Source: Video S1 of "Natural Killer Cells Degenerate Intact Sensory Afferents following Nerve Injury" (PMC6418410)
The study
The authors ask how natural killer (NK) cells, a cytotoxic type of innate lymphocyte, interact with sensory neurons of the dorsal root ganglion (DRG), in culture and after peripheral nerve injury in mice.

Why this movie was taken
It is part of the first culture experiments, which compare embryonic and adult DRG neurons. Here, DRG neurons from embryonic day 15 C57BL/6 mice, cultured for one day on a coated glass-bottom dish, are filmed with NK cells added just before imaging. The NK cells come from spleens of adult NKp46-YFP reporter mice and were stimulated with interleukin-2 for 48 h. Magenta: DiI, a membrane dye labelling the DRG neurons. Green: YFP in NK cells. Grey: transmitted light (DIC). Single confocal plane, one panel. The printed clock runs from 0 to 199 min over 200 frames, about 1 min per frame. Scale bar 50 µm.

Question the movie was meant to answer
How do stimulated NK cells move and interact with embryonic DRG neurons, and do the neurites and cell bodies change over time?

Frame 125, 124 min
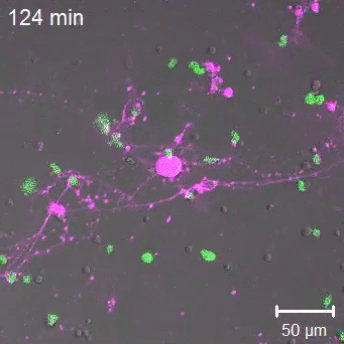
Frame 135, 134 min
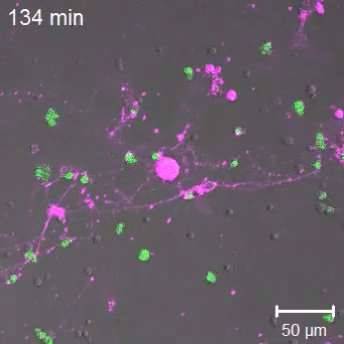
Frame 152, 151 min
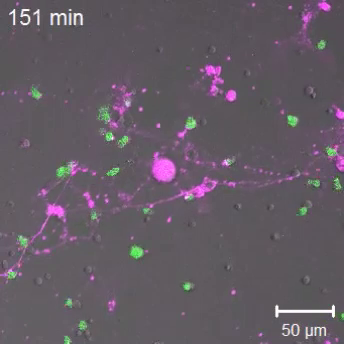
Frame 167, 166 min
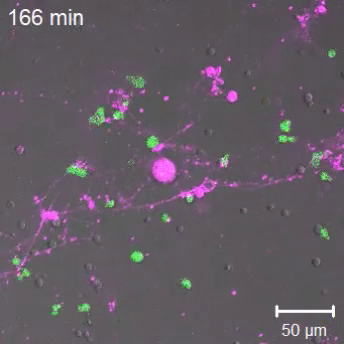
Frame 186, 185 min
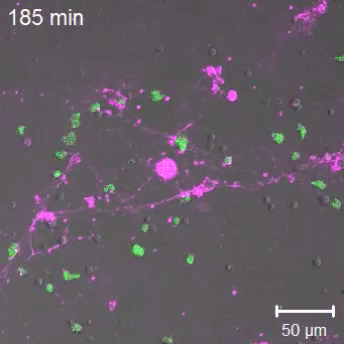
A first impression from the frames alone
Soma tolerates early NK contact but contracts in steps at late contacts. Seen: NK cells sit on opposite sides of the soma during the first half hour with no visible shrinkage. After most neurites are lost, each renewed contact (about 124-127, 141-143 and 181-186 min) is followed by a rounder, smaller section that does not recover, and nearby debris stays put. Inference: the soma changes from tolerant to vulnerable. It may lose the neurite tension that kept it spread, or sublethal hits may accumulate until repair fails. A step at each touch, rather than smooth decline, suggests touch triggers contraction or detachment in a primed cell. The direction also differs: the soma is displaced away from the NK cell at the first contact and toward it at the last. Section area in one plane is not volume.

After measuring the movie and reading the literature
Neuron body shrinks stepwise during late NK-cell contacts
In one embryonic sensory neuron, the cell body became smaller and rounder in three abrupt steps about two to three hours after killer cells were added, at three of five late contacts with those cells, whereas two early contacts caused no lasting loss of area; whether force, cell damage or a tilt of the body caused the steps is untested.

This is one neuron, and the tests that would show cause (z-stacks, a viability dye, perforin-deficient killer cells, inert touch, neurite-cut somata alone) cannot be run on it. What follows is timing and shape.

The neuron meets natural killer cells twice. In the first 40 minutes two of them sit on opposite sides of its cell body, and neither contact leaves a lasting loss of area. The body is not untouched: as they leave they draw out a neurite base and a bleb of soma, and a fit to its lower edge, unreliable while it is elongated, does fall. For the next 80 minutes almost no killer cell touches the body, the neurites bead and vanish, and the section still loses about 8%.

Then contact resumes. The section falls from about 443 to 361, 340 and 260 square micrometres, a 41% loss at every threshold. Change points fall at frames 125, 143 and 184-187. The edge away from the killer cells shows the same steps, so the cells are not merely hiding the soma. One static body neither shrinks nor blurs, so global focus and gain are not the cause. The image jitters by up to 2 pixels; after correction the soma is displaced away from the killer cell at two steps and toward it at one.

Three of five late contacts carry a step; those at frames 117 and 162-163 do not. The third step comes as the cell lets go after pulling the soma into a teardrop. The timing match (p = 0.017) rests on three events chosen afterwards, and loss also continues slowly without contact.

Landing, sweeping and pulling all apply force, and the soma turns from angular to round. I therefore favour mechanical release of a poorly anchored, dying soma (inference, about 50%). A taller cell of equal volume could give this smaller section, so shrinkage in volume is not shown. Local height or tilt changes are not excluded, and added cytotoxic damage is plausible in a contact-dependently lethal culture.

It does not repeat: one other embryonic soma with several attached killer cells keeps its outline for 90 minutes, and one adult soma is steady, though neither reaches the late state. The paper states neurite destruction and cell death; Figures 1 and S1 give no soma time course, and its cell-body area plot is of adult neurons. The nearest work is additive cytotoxicity in tumour cells, with adhesion-dependent killing beside it. What remains new is a single described case.

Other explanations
1. Cytotoxic hits on a weakened soma, accumulated or newly lethal (about 20% as main cause). For: culture is cytotoxic by LDH, contact- and NKG2D-dependent; peripheral blebs and slow loss after the last step. Against: steps take 2-5 min and coincide with push or pull; about 80 min without soma contact separate early from late contacts; no death, calcium or perforin readout.
2. Soma moves or tilts in z, so one plane cuts a smaller section (about 20%). For: soma is displaced at every step; edge width falls at step 1; lower edge blurred at 147-180 and less so after 184. Against: corners and stubs change as well; a static body stays sharp, though this tests only global focus. Not excluded.
3. Intrinsic dying neuron, contacts coincidental (about 9%). For: slow decline without contact; contacts at 117 and 162-163 without effect; one neuron only. Against: 3 of 3 steps in contact frames (p = 0.017, post hoc) and flat plateaus between.
4. Global focus, jitter, gain or NK occlusion (about 1%): tested, cannot explain lasting steps.

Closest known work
Nearest: PMC8410835 (opened, passages): 'additive cytotoxicity', serial sublethal CTL hits on tumour cells sum to death, damage half-life 56.7 min. Same: early contacts survived, later ones followed by damage. Differs: T cells and tumour cells; calcium and apoptosis readouts.
PMC9647090 (opened, passages): NK and T cells kill round unattached tumour cells better than flat adherent ones. Same link of adhesion and vulnerability; adhesion is set by the substrate, not lost during attack; no neurons.
PMC6418410 (opened, passages): same movie; neurite destruction and cell death, no soma steps.
PMC12853809 (opened, passages): NKG2D ligands on injured sensory neurons; no soma shrinkage in the passages.
PMC8100528 (opened, passages): CD8 T-cell motility on human neurons; no soma contraction in the passages.
Abstract only: PMC8323222 (target membrane dynamics and NK killing mode), PMC9856751 (mechanical tearing of fragile dendrites).
Left as new: a descriptive case, in one sensory neuron, of stepwise soma-section loss and displacement timed to 3 of 5 late NK contacts.

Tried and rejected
Debris tracking at the first coordinates was mis-centred; redone in a check. The raw 6 px soma jump at frame 127 includes about 2 px of image jitter; subtracted in a check. The dip to 347 px at frame 143 is mostly NK cover; only plateau values used. Soma intensity rejected as a volume readout (saturated). Whole-field DIC registration found at most 0.4 px steps and missed the jitter, so fiducials were used instead. Control bodies in a check returned empty; of four fixed ROIs in a check only the upper-right body was usable. Automatic soma area and NK mask in mmc4 failed; judged from DIC by eye. Lower-edge circle fit rejected for the early, elongated soma. Smooth-decline models fit worse, descriptively.

